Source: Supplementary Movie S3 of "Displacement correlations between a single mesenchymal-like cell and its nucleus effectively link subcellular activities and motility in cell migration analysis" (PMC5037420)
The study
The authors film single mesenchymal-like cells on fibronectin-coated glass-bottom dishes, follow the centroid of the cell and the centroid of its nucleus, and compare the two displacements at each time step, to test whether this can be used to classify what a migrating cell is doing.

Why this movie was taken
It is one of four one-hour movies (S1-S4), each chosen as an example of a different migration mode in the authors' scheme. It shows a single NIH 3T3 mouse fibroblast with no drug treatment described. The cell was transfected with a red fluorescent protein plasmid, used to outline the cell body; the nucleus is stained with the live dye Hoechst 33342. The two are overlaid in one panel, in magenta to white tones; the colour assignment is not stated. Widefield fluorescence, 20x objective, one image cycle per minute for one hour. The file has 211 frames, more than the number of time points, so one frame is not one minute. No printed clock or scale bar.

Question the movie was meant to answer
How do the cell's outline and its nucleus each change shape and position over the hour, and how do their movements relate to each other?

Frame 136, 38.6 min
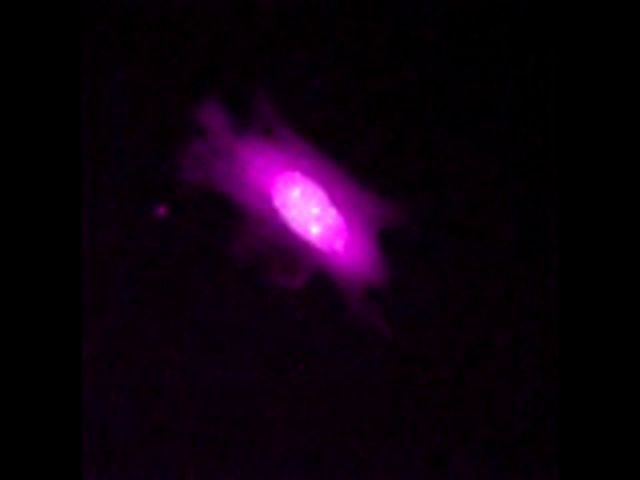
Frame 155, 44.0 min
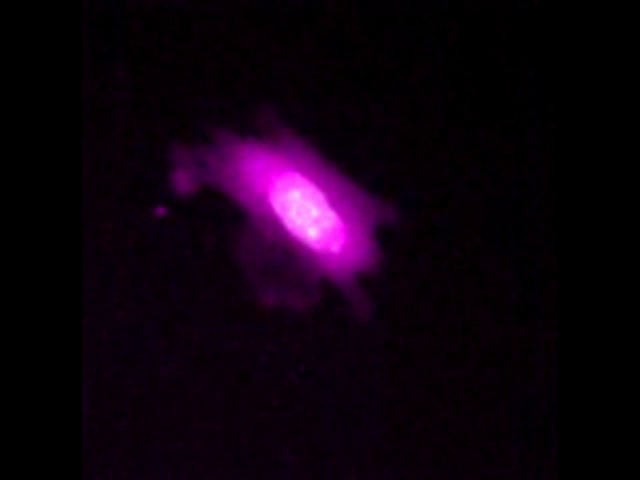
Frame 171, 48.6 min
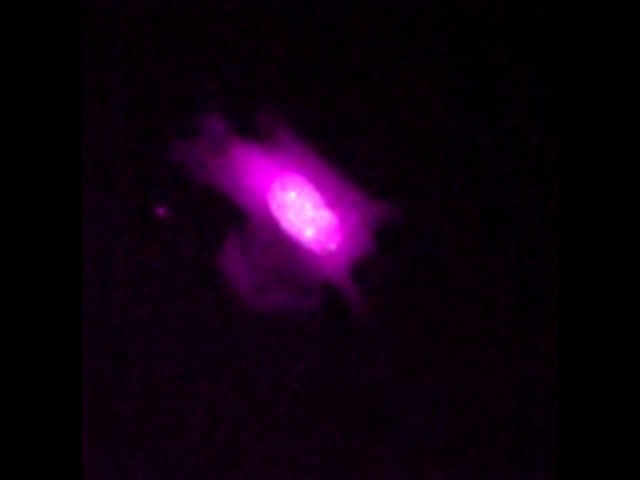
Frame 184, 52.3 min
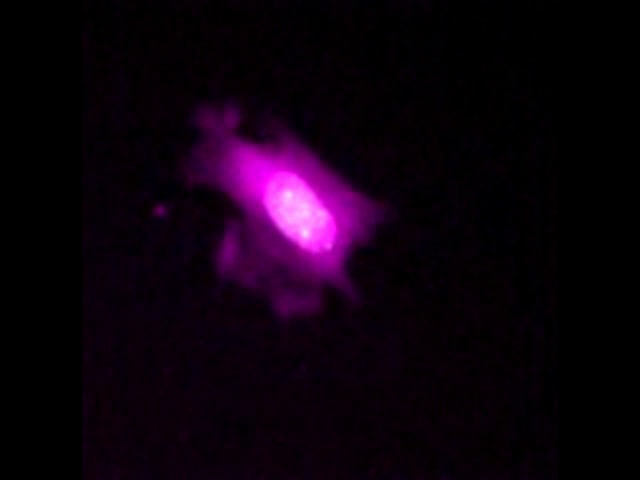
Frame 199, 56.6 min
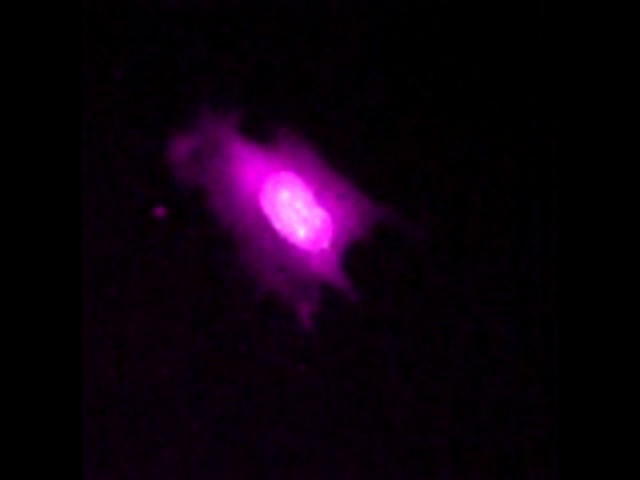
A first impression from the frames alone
Nuclear transport becomes appreciable only after the narrow end has begun to recede, and is fastest as the side sheet fails. Seen: the nucleus barely moves while early lobes advance and collapse. The narrow end recedes from about 33 min, and most nuclear displacement follows after 38.6 min, fastest at about 49-54 min as the sheet is breaking up, then nearly pausing. Known: rear release and actomyosin contraction can both drive nuclear forward movement in fibroblasts. Inference: early protrusion may be mechanically uncoupled from the nucleus until rear hold weakens, so the same size of edge excursion moves the nucleus only in the later state. This is directly relevant to comparing nuclear and cell centroids, because the relation would change with rear state rather than with protrusion alone.

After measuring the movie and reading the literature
Nucleus moves late, mostly sideways toward new sheet
In this one fibroblast the nucleus stays almost still for half an hour and then shifts about two micrometres, mostly sideways toward a newly spreading sheet, and it begins to move away from the retracting narrow end only about 14 minutes after that end began to retract.

The causal claim, that rear hold uncouples the nucleus until it weakens, needs severing, traction or inhibitor experiments that cannot be run on a movie. It is untested. What follows is one cell and one event.

The cell begins as a slanted spindle with its narrow end to the lower right. For about 30 minutes thin lobes advance and collapse at the other end while the nucleus barely moves. The narrow end then shortens, a sheet spreads from the lower-left flank, and the nucleus shifts. The first reader saw this order correctly. With drift removed, nuclear speed is 0.05 px/min at 2-22 min, 0.49 at 38-48 and 1.00 at 48-54; about 78% of a 16 px move (roughly 1.9 um) falls after 38 min. The narrow end starts to recede at about 33 min (31.5-35.5 across thresholds).

Direction changes the meaning. About 14 px of the move is sideways, toward the new sheet, and 8 px is away from the narrow end. The sideways part starts at 39.5 min, shortly after sheet growth at 37; the other part starts at 47.5 min, when the end has already withdrawn about 30 px. So rear withdrawal did not promptly carry the nucleus along its own axis. Nor does the sheet simply fail: its outline shrinks after 51 min while fluorescence there goes on rising to 54 min. A slow creep of about 3 px precedes rear withdrawal, only slightly above drift.

Evidence against my reading: narrow-end speed tracks sideways nuclear speed (0.84) as well as the sheet does, the nucleus is fastest after the sheet area stops growing, and both slow together. In 4 of 4 other movies nuclear steps correlate with edge retraction; in this one they correlate with protrusion instead (0.57 against -0.03). A further test, whether the nucleus follows near edges better than far ones, held in 3 of 5 movies, was weak in S2 and failed here. I therefore read the event as a repolarisation in which rear loss and side growth act together, without separating them.

The core idea is already the paper's premise: the nucleus is stationary in protrusion and moves when the trailing edge detaches. The paper plots this cell's minute-by-minute relation as a barcode but does not discuss a switch. In my recalculation protrusion-mode steps are 20 of 31 at 2-33 min, 0 of 6 at 48-54 and again 6 of 6 at 54-60. Figs S1 and S2 add no timing. Related work measures nucleus-cell lag in glioma cells. What is left as new is the timing and sideways direction in a single cell: a modest instance of known behaviour.

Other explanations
1. Rear release alone frees the nucleus (first reader): about 22%. For: order in 1 of 1 event (33.5 min, then 39.5 and 47.5), speed correlation 0.84, both slow together, and retraction coupling in 4 of 4 other movies. Against: 33-48 min, the end recedes about 30 px with almost no nuclear motion along that axis, and the move is mostly sideways.
2. Sheet-led pull alone, rear incidental: about 10%. For: direction and onset. Against: nucleus fastest when sheet area no longer grows.
3. Drift, bleaching or display artefact: about 3% for the main move. Particle drift is 2 px against 16 px corrected; total fluorescence is steady at 2,650-2,960; no splice. Drift does explain part of the early creep.
4. Chance ordering of independent slow trends, about 5%; with one event it cannot be excluded for any causal reading.

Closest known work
Nearest opened: PMC5037420 (the source). Same: nucleus stationary in protrusion, moving on rear detachment. Left as new: only the timing and sideways direction in this one cell.
PMC3972233 (opened, passages): glioma cells on patterned strips; nucleus-to-cell-centroid cross-correlation with lag, cell-line and myosin dependent. Same kind of measurement; differs in cell type, confinement and absence of rear-release timing.
PMC8963884 (opened, passages): RPE1 cells; protrusion maps align with movement and trafficking follows protrusion by about 19 min. Does not time nuclear translocation against rear release in the passages read.
PMC10881163 (abstract only): fibroblasts move discontinuously with transient protrusions and abrupt retraction of a narrow trailing edge; no nuclear timing.
PMC7490296 (abstract only): review of saltatory neuronal migration, process extension then cell-body translocation.
Actomyosin pulling the fibroblast nucleus from the front is recalled from memory; my search did not return that paper.

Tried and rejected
- Particle centroid in a large box was noisy; a Gaussian fit revealed about 2 px drift.
- Nuclear threshold centroid against texture registration: same phases.
- Narrow-end hinge at four thresholds: 31.5-35.5 min.
- Sideways hinge without drift correction (37.5 min) replaced by 39.5 min with it; exact coincidence with sheet growth is therefore dropped.
- A retraction-first rule across movies: not uniform.
- Gap dependence as a general rule: 3 of 5, fails in this movie.
- Time-shift null does not remove slow trends; lag correlations are not used as causal evidence.

